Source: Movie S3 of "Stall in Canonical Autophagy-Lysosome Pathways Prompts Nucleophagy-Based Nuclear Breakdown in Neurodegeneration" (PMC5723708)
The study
The authors study autophagy and the state of the cell nucleus in the polyglutamine disease DRPLA, using mouse and fly models, patient fibroblasts and a human neuroblastoma line. One part asks how LaminB1, a protein of the nuclear lamina, is handled when autophagy-lysosome clearance is blocked.

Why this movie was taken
It follows LaminB1 live in a single cell. The cell is a human SK-N-BE(2) neuroblastoma cell (one figure legend writes SK-N-BE(3), probably a typing error), co-transfected with EGFP (green, used to mark the cytoplasm and so the extent of the cell) and mCherry-LaminB1 (red, the lamina protein; yellow or orange where it overlaps green). It was treated for 48 h with bafilomycin A1, which blocks lysosomal clearance. Confocal live imaging, one panel with the two colours merged. No clock or scale bar is visible in the two frames checked, and frame interval and total duration are not stated. The file has 343 frames, of which only about 127 are distinct, so many are repeats.

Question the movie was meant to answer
Where is LaminB1 in such a cell, and does its distribution change over time?

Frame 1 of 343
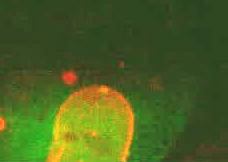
LaminB1 in this neuroblastoma cell is mostly where a nuclear lamina protein should be. It is farnesylated and normally assembles into a meshwork under the inner nuclear membrane, supporting the envelope and tethering chromatin. mCherry-LaminB1 accordingly traces a continuous rim around the domed end of the nucleus, the rest of which lies outside the field. EGFP fills the cytoplasm and also the nucleus, being small enough to pass nuclear pores, so its presence inside does not mean the envelope has ruptured. A darker intranuclear patch may be a nucleolus.

Some LaminB1 is also off the rim. A bright, round body lies just outside the nuclear apex, near the edge of the EGFP-rich cytoplasm, with another farther to the side and a fainter spot beyond the apex. The rim has a local thickening at the apex, and a small focus sits within the nuclear outline, possibly a lamina fold.

In other cells, autophagy can carry LaminB1 from nucleus to lysosome. Bafilomycin inhibits the V-ATPase, so after 48 h such cargo should accumulate undegraded. The outer bodies could be that cargo, but overexpressed aggregates or micronuclei are alternatives. One frame cannot show whether they came from the nucleus; the movie tests whether LaminB1 leaves the rim or moves.

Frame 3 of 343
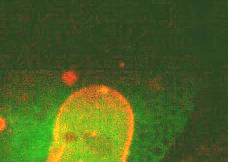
LaminB1 does not visibly redistribute over these frames: the rim stays continuous, its apical thickening stays attached, and the bodies outside the nucleus keep their size and place. The lamina is a stable polymer, and in other cells lamin B1 exchanges very slowly, so a static rim is expected. The interval may be almost no real time, since many frames are repeats, so this stillness says nothing yet about whether the outer bodies are mobile or came from the nucleus.

The nuclear interior is a little easier to read. EGFP is reduced in two neighbouring patches, probably nucleoli, and the small LaminB1 focus abuts one of them. That would suit an envelope infolding, which in other cells often reaches nucleoli, though an intranuclear lamin aggregate is also possible. The broader LaminB1 haze beneath the apex is probably sloping envelope caught obliquely in the optical section, rather than lamin released into the nucleoplasm.

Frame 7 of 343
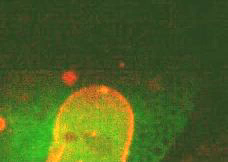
LaminB1 again shows no redistribution: the rim, its apical thickening, the internal focus and the bodies outside the nucleus all hold their shape and place. These frames look like repeats of nearly the same moment, so they cannot separate a stably anchored lamina and immobile bodies from too little elapsed time.

The still view does help weigh what the outer bodies are. The body beside the apex appears filled with LaminB1 rather than ringed by it, and EGFP is weak there. A micronucleus with an intact envelope would more likely show a lamin shell around an EGFP-containing interior, so compact cargo or an aggregate seems somewhat more likely, although a small shell could blur into a solid spot at this resolution. Weak EGFP alone does not show that a membrane encloses the body, because the surrounding cytoplasm is also dim. A fainter, diffuse LaminB1 patch on the other side of the apex is probably a similar body out of focus.

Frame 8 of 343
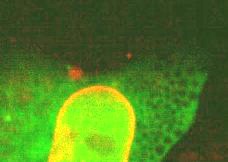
The nucleus keeps its lamina intact, but the view has jumped, probably to a different optical section and perhaps also a later moment. EGFP is brighter throughout, the rim is crisp and even, and the LaminB1 haze beneath the apex has largely cleared, which supports the earlier reading of sloping envelope. The apical thickening and internal focus have gone, more likely left out of plane than dissolved, given how slowly lamin B1 exchanges in other cells. A broad LaminB1 sheet along one flank is probably folded or tilted envelope, and the large EGFP-poor oval is probably a nucleolus.

The cytoplasm toward the sharp cell edge is now packed with small round, EGFP-excluding compartments. They could be undegraded autophagic or lysosomal vesicles, though mitochondria or lipid droplets would also exclude EGFP; none is obviously filled with LaminB1.

The apical LaminB1 body and smaller spot have shifted by different amounts while the nucleus barely moved, suggesting they are not anchored to its envelope. No LaminB1 is seen leaving the rim.

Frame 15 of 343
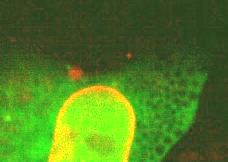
The cell shows no visible change over this interval: the LaminB1 rim, the sheet along one flank, the bodies beyond the apex and the EGFP-excluding compartments all keep their places. Small organelles in living cytoplasm normally jitter even when they are not being transported, so compartments this still suggest one repeated image rather than an arrested cell. The stillness therefore says nothing about lamina stability or whether bafilomycin has slowed vesicle traffic.

The apical LaminB1 body sits at the margin of the EGFP-rich cytoplasm, and the smaller spot lies where EGFP is barely above background. Both could be in thin peripheral cytoplasm, but the smaller one could also lie outside this cell, so counting it as exported lamin would be premature. My earlier inference that these bodies are not anchored to the envelope was also too strong, since a change of optical section alone could have shifted their apparent positions.

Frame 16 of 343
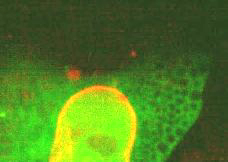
The LaminB1 bodies outside the nucleus have moved relative to it. The apical body moves slightly to one side and the small spot to the other, while the nucleus shifts only a little, so rigid drift cannot explain it. Because the nucleolus and flank sheet persist, the optical section is probably similar, which partly restores the idea that these bodies are not fixed to the envelope. Brownian jitter, cytoplasmic flow or short motor-driven steps could all produce this, and their origin remains unknown.

The rim stays continuous but now has a small LaminB1-rich focus on the shoulder facing the vesicle-packed cytoplasm. Given lamin B1's slow exchange in other cells, this is more likely a fold or an adjacent body entering the plane than fresh assembly. It could mark a budding site, but nothing has detached.

The EGFP-excluding compartments have rearranged and look sharper, and the cell margin lies slightly farther out. This suggests live organelle motion and modest spreading, though a small focus change could contribute.

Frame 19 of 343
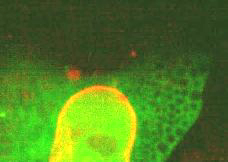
The cell does not visibly change over this interval: the LaminB1 rim and its shoulder focus, the bodies beyond the apex and even the small EGFP-excluding compartments all stay in place. Since those compartments had just rearranged, their complete stillness again points to a repeated image, so it cannot show whether the shoulder focus is stable or about to bud.

The held view does show a faint LaminB1 spot to the side of the nucleus, surrounded by EGFP-rich cytoplasm. It is therefore a better candidate for LaminB1 inside this cell but off the envelope than the small spot beyond the apex, although it is dim and could lie above or below the plane. A weak LaminB1 patch also sits in an EGFP-poor area beside the nucleolus. It could be an envelope infolding cut obliquely, perhaps related to the internal focus seen earlier, but its identity is uncertain.

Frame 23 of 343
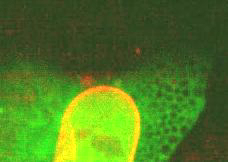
The larger LaminB1 body is moving through the cytoplasm independently of the nucleus, and this time toward it. The nucleus, nucleolus and small distant spot all shift by a similar amount in roughly the same direction, which could be cell movement or stage drift. The apical body travels about three times as far and now lies almost against the rim, looking dimmer and less compact. This strengthens the case that it is not fixed to the envelope. Short motor-driven transport could explain the step, as could cytoplasmic flow, and its dimming may mean it is also leaving the focal plane. Its approach says nothing about where it formed.

The shoulder focus has gone, leaving a continuous rim and no detached LaminB1 body beside it. That weakens the budding idea; a fold or neighbouring body leaving the plane is likelier. The LaminB1 patch beside the nucleolus has moved with the nucleus and looks more compact, supporting an intranuclear structure such as an infolding or aggregate.

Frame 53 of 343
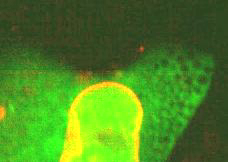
The cell is changing shape around its nucleus. Cytoplasm packed with EGFP-excluding compartments advances beyond the nuclear apex on the sharp-edged side, leaving a concave margin above the apex. Protrusion or flow into that lobe is likely, though a focus shift could exaggerate it. The nucleus gains a shallow waist below its dome, suggesting that cytoskeletal forces are bending the envelope; a tilted optical section is an alternative. Its LaminB1 rim bends without a visible gap, and nothing buds from it.

The apical LaminB1 body becomes compact and bright again, then slips back along the shoulder, away from the apex, by about its own diameter while the nucleus shifts the other way, and fades. Its approach to the rim was therefore transient and its dimming probably a focus change. Across the apex, a small body carries both LaminB1 and EGFP; bafilomycin could preserve acid-sensitive EGFP inside a vesicle, but overlying cytoplasm could also explain the overlap. A bright LaminB1 body is again seen at the far side of the cytoplasm, where one lay at the start, well away from the rim. The small distant spot now borders the advancing lobe, making it more plausible that it belongs to this cell.

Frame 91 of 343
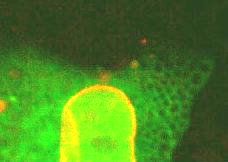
The bodies carrying LaminB1 move through the cytoplasm while the lamina stays intact. The large apical body travels along the outside of the nucleus, from its shoulder to just above the apex, while the nucleus shifts slightly the other way. The travel is spread over several successive images rather than made in one jump, and the body carrying LaminB1 and EGFP and its smaller neighbour move the same way for most of it. That suits flow of the margin or a shared cytoskeletal track, though separate motor transport could also do it. The large body brightens, then dims, probably as focus changes, and I see no bridge to the rim.

The body carrying LaminB1 and EGFP moves outward toward the lobe, with the smaller neighbour keeping pace, then drops partway back while the large body keeps going, so the sharing is incomplete. Its EGFP persists where surrounding cytoplasm is dim, which weakens my overlying-cytoplasm explanation and favours enclosed cargo, though bafilomycin-induced autofluorescence is possible.

The lobe dims and its sharp edge bows inward, suggesting thinning or partial retraction, or a changed section. The focus beside the nucleolus comes and goes, fitting a structure crossing the focal plane.

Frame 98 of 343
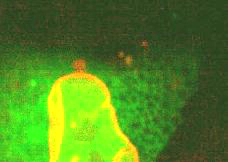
The nucleus has been displaced and reshaped, and the lamina folds with it without breaking. The apex, nucleolus and flank sheet shift together, while the small distant spot barely moves, so stage drift alone cannot explain it. The waist is now a deep shoulder: LaminB1 forms a spur into the nucleus there, and lower down a curved band sets off a small lobe. Cytoskeletal force on the envelope could produce both, though all of this appears between two successive images, so a new optical section could also have revealed folds already present. The focus beside the nucleolus is bright again, fitting an infolding or aggregate.

The large apical LaminB1 body moves with the nucleus, now appears broader and meets the rim through a short LaminB1-rich neck. This tempers my view that it moves freely. It could be tethered, docking or continuous with the lamina. Blur between close structures could mimic a neck, but the bridge is brighter, relative to the body, than when the body lay about as close to the rim in the previous image. Since the body was already outside, this is not seen budding.

The sharp cell edge lies farther in, supporting retraction.

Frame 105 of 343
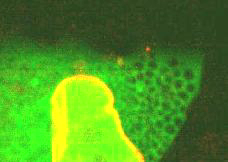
The cell's cytoplasm now reveals how densely it is loaded with round, EGFP-excluding compartments. They appear in one abrupt step, together with brighter EGFP and loss of the intranuclear focus and lower LaminB1 band, so a new optical section is more likely than sudden vacuole formation. Their round, fairly uniform outlines suit swollen undegraded lysosomal or autophagic vesicles after bafilomycin, but lipid droplets or rounded mitochondria remain possible. LaminB1 signal is no higher inside them than in the cytoplasm around them, so most of these compartments are probably not carrying detectable lamin.

The LaminB1 rim stays smooth and unbroken, and the spur at the shoulder persists, which supports a real fold. The apical body fades, leaving only faint signal toward the rim. Body and nucleus both shift too little here to test whether a tether joins them. The small distant spot becomes compact and moves to the lobe's upper margin, while one body carrying LaminB1 and EGFP remains visible. The margin lies farther out again, so my earlier retraction may have been partly a focus effect.

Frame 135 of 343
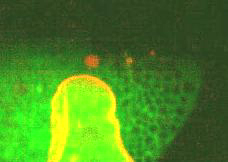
The lamina folds in and then opens again without breaking. The LaminB1 spur at the nuclear shoulder first deepens into a cleft capped by an overhanging dome, while the neighbouring EGFP-excluding compartments stay fairly sharp, so real bending of the envelope, probably by cytoskeletal force, is likely. It then shrinks to a shallow waist, but this coincides with blurring of the compartments and the return of haze beneath the apex, so a changed optical section may account for part of the recovery. Nothing is seen pinching off from the cleft.

The large apical LaminB1 body becomes bright and compact and moves sideways and slightly outward, with a clear gap from the rim. This argues against the earlier neck being a firm connection. The body carrying LaminB1 and EGFP moves the same way by about the same amount, the distant spot about half as far, and the nucleus hardly at all. That suits cytoplasmic flow along the margin, though separate transport is possible.

As surrounding EGFP dims, both larger bodies become more LaminB1-dominant. My case for EGFP enclosed as cargo is therefore weaker; overlying cytoplasm probably contributed.

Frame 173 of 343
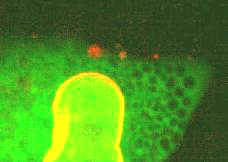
The nuclear envelope keeps bending and relaxing as one unbroken sheet. The shoulder indentation reappears farther down the nucleus, deepens into a LaminB1-lined spur, then flattens to a shallow waist still farther from the apex. Meanwhile the dome above it fills out by about a tenth, leaving it broader and smoother. This time the EGFP-excluding compartments stay sharp as the fold opens, so real unfolding is more likely than a focus change. The nucleus may be slipping past a fixed constriction, or shifting cytoskeletal force or cytoplasmic pressure may be moving the fold; nothing pinches off.

The large apical LaminB1 body moves outward to the margin of EGFP-rich cytoplasm, widening its gap from the rim. The body carrying LaminB1 and EGFP moves toward it, while the small distant spot moves the other way, so one shared flow no longer explains all three. Its changing LaminB1-to-EGFP balance keeps its cargo uncertain. Two fainter spots also lie near the margin. Peripheral sorting or export is possible, but no body is seen crossing the cell edge.

The most distinct EGFP-excluding compartments look about a fifth wider, which could mean vesicle swelling or fusion, or simply a section nearer their middles.

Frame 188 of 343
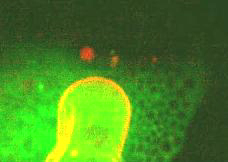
The two nearest LaminB1 bodies move opposite to the nucleus. At first the large body drifts slightly the same way as the nucleus; then it and the LaminB1/EGFP body shift together by nearly equal amounts, with a faint neighbour of the latter keeping pace, while the distant spot barely changes sideways. That suggests local flow or a shared cytoskeletal support rather than attachment to the envelope. The large body keeps a clear gap from the rim and makes no further outward progress, which weakens the hint of export.

The LaminB1 rim stays continuous. The flank sheet partly separates into rim and inner strand, supporting a fold of envelope, and an intranuclear LaminB1 focus reappears below the nucleolus. The waist is no longer distinct, either flattened or carried out of view. The EGFP-excluding compartments blur and look narrower at the same time, so the optical section has probably changed and sectioning may have contributed to their earlier enlargement. Even blurred, though, they remain somewhat wider than those in the first images, so some real swelling or fusion is still possible.

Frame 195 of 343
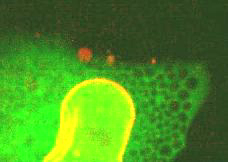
The cytoplasm again shows its dense load of round, EGFP-excluding compartments, larger near the cell edge than near the nucleus. They sharpen in a single step as EGFP brightens and a cytoplasmic EGFP focus disappears, so a returning optical section explains this step better than sudden swelling. Yet the clearest ones have now been about a fifth to a quarter wider than in the first images in several sharp sections, so slow swelling or fusion is plausible. They could still be bafilomycin-stalled lysosomal or autophagic vesicles. A few interiors look faintly LaminB1-positive, but on average LaminB1 signal is no higher inside them than around them.

The crisper EGFP boundary helps place the LaminB1 bodies. The large one straddles the cytoplasmic margin, while the LaminB1/EGFP body and the distant spot lie at or just beyond it. They could be in thin peripheral cytoplasm, on the cell surface or outside; no crossing is seen, so export is unproven. The two nearest bodies again shift opposite to the nucleus, further weakening any attachment to its envelope.

The LaminB1 rim remains unbroken, and the flank fold and the dimmer intranuclear focus move with the nucleus.

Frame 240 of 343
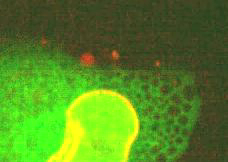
The nucleus leans and bends inside the cell, its LaminB1 rim unbroken. Its lower part slants toward the flank-sheet side, where the sheet folds more sharply, and the opposite shoulder curves in slightly nearer the apex. The nucleus narrows only a little below the dome, so this is more bending than pinching. The compartments stay sharp, favouring a real shape change, probably from cytoskeletal force.

The nuclear apex moves inward, mostly in one step, but the EGFP margin above it recedes by nearly as much, and the large LaminB1 body, distant spot and lobe compartments shift the same way. Most of this is therefore cell-wide movement or drift, and the nucleus does not clearly draw back from the cytoplasmic margin. It does separate from the large body, whose distance to the rim grows by about a quarter. The LaminB1/EGFP body does not follow and later moves outward, so its shared support with the large body now looks doubtful. A bright LaminB1/EGFP body briefly appears at the far side of the cytoplasm, where one was seen before, then leaves view; its source is unseen.

The lobe's corner pulls in and its lower edge fills out, suggesting that the cytoplasm is rounding without losing its EGFP-excluding compartments.

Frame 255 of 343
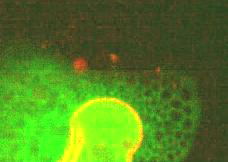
The large LaminB1 body separates further from the nucleus by sliding sideways along the cytoplasmic margin. First the nucleus, all the outer LaminB1 bodies and the lobe's compartments shift together, best explained by stage drift or whole-cell movement. Then the large body steps sideways while the nucleus moves slightly the opposite way. The LaminB1/EGFP body makes a smaller step in the same direction, and the distant spot barely follows. Local flow or separate motor-driven transport could explain this; a rigid tether to the envelope could not.

The LaminB1 rim stays unbroken and the nucleus keeps its slight neck, so the bend persists. The flank sheet resolves into parallel strands, supporting folded envelope, and a faint LaminB1 focus reappears inside the neck near the nucleolus. The EGFP-excluding compartments blur at the same step, so that focus has probably entered the optical section rather than formed. No LaminB1 is seen budding off.

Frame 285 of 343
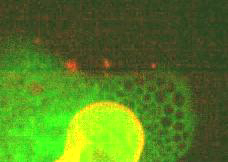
The LaminB1 bodies slide along the cytoplasmic margin while the bend in the nucleus relaxes. Most of the large body's sliding is one late step, in which the LaminB1/EGFP body and the distant spot move the same way by roughly half as much, the lobe's compartments less, and the nucleus not at all. Graded movement suits margin flow or shared cytoskeletal support better than stage drift, and revives the shared support I had doubted.

The dome broadens slightly and the neck loses its concave side. The nucleus, the lobe's compartments and the EGFP margin all move inward by similar amounts, so the nucleus is not sinking away from the margin. That shift carries some of the neck out of view, but not enough to hide it all, so partial unfolding is likely. The LaminB1 rim stays continuous, and the flank strands blur into one band.

The EGFP-excluding compartments sharpen and look wider partway through, then soften again with no net change in width, which suggests a changing section; the cluster near the cell edge stays recognisable. Toward the opposite side, an EGFP-poor, faintly LaminB1-positive patch persists within EGFP-rich cytoplasm. It is a possible cargo-bearing compartment inside the cell, though low EGFP may simply expose background.

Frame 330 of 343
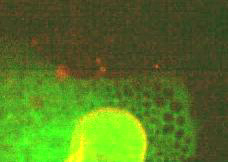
The large LaminB1 body continues along the cytoplasmic margin, away from the distant spot, while the nucleus shifts slightly the opposite way. Body, nucleus, lobe compartments and margin also move inward together while the distant spot hardly does, so the cell may be shifting as a whole past a spot that is less firmly part of it; stage drift alone is unlikely. The cytoplasm on the large body's side dims and its margin seems to draw back, so retraction may carry the body; thinning or a changed section could contribute.

The LaminB1/EGFP body becomes a distinct pair in one step, and its two parts then travel together, though their spacing varies almost twofold, so they are not rigidly joined. The earlier neighbour coming into focus is likelier than fission. The LaminB1-positive, EGFP-poor patch moves inward without dispersing, supporting a discrete compartment in the cytoplasm, though its cargo is unproven.

The nucleus is now a smooth dome without its neck, with the flank fold narrowed to a strand. Its LaminB1 rim looks weaker but unbroken; background brightened abruptly at the same time, and the rim partly recovers as background falls, so this is no evidence of lamin loss. Nothing buds.

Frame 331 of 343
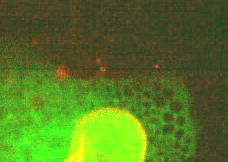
The cell does not visibly change over this interval. The LaminB1 rim and flank strand, the large LaminB1 body at the cytoplasmic margin, the LaminB1/EGFP pair, the distant spot and even the small EGFP-excluding compartments all keep their places. Compartments this still, after repeated rearrangements, again suggest a repeated image, so the pause does not show that the large body has stopped moving or that the nucleus has settled into its smooth dome.

The held view adds one tentative detail: the lower member of the LaminB1/EGFP pair has a slightly darker centre within a brighter edge. That could be a small vesicle carrying signal near its membrane, or a tiny lamin shell, but it is too close to the limit of resolution and compression to decide. The large LaminB1 body still looks filled rather than ringed, which keeps compact cargo or an aggregate somewhat likelier than a micronucleus.

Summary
LaminB1 normally forms a lasting meshwork under the inner nuclear membrane, and in other cells autophagy can carry some of it out for degradation (PMC6460388). In this bafilomycin-treated cell the LaminB1 rim stayed unbroken throughout, while several LaminB1 bodies lay off the nucleus from frame 1. The largest shifted by frame 16, approached the rim by 23, slid back by 53, travelled to above the apex by 91 and appeared to touch the rim at 98. It had a clear gap by 135, then slid along the cytoplasmic margin from 255 to 330, ending far from the rim. Flow or motor transport could explain this; a rigid tether could not. The nucleus also bent: a shoulder fold present at 98 deepened by about 120, moved away from the apex through 173 as the dome filled out, and a slight bend at 240 gave way to a smooth dome by 330. Cytoskeletal force is probable. Round EGFP-excluding compartments, possibly stalled lysosomes or autophagic vesicles, filled the lobe and looked about a fifth wider for much of the movie after frame 98. Real times are unknown: the file holds about 43 distinct images, most shown for seven or eight frames.

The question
Partly. LaminB1 is mainly at the nuclear rim, with folds and occasional foci inside the nuclear outline, plus a few discrete bodies outside it (frames 1, 16, 98, 195, 331). The outer bodies change position relative to the nucleus, most clearly at 23, 91, 135, 255 and 285, so the extranuclear distribution is dynamic while the rim persists. Rim brightness is clipped in much of the movie, so modest LaminB1 loss there would not show. The movie does not show where the bodies came from: none is seen budding, and the neck at 98 could be partly blur. It also does not show that any leaves the cell, or that bafilomycin caused them, since there is one cell, no untreated control, no lysosomal marker and changing focus. In related SH-SY5Y neuroblastoma cells, bafilomycin does raise cytoplasmic LaminB1 puncta, distorts the nucleus and is followed by release of nuclear material in large vesicles (PMC13303863), so both bodies and bending here would fit.

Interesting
First, the envelope folds deeply and reopens without a visible gap (frames 98, 120, 150, 173), with the fold moving steadily away from the apex. The lamina may be soft, under fluctuating force, or slipping past a constriction. LaminB1 overexpression alone misshapes the envelope in other cells (PMC13195094), so the transfected protein may contribute. Confidence in real bending is moderate; z-stacks with actin, microtubule or myosin inhibitors, with and without bafilomycin and with endogenously tagged LaminB1, would test it.

Second, the obvious LaminB1 bodies gather near the cytoplasmic margin, whereas the EGFP-excluding compartments on average contain no more LaminB1 signal than the cytoplasm around them (frames 105, 195, 331). Lamin cargo may occupy a small, distinct compartment, lie outside the cell, or be overexpressed aggregate. I am confident of the pattern, not its meaning, and less so that the widening of the compartments is swelling rather than sectioning. LC3, LAMP1, lipid and membrane markers and assays of the medium would separate these.

Third, a LaminB1 focus recurs near the nucleolus (frames 1, 98, 195). It could be an envelope infolding or an intranuclear aggregate. Confidence that it is intranuclear is moderate, and that it is one structure low. An inner-membrane marker with correlative electron microscopy would decide.

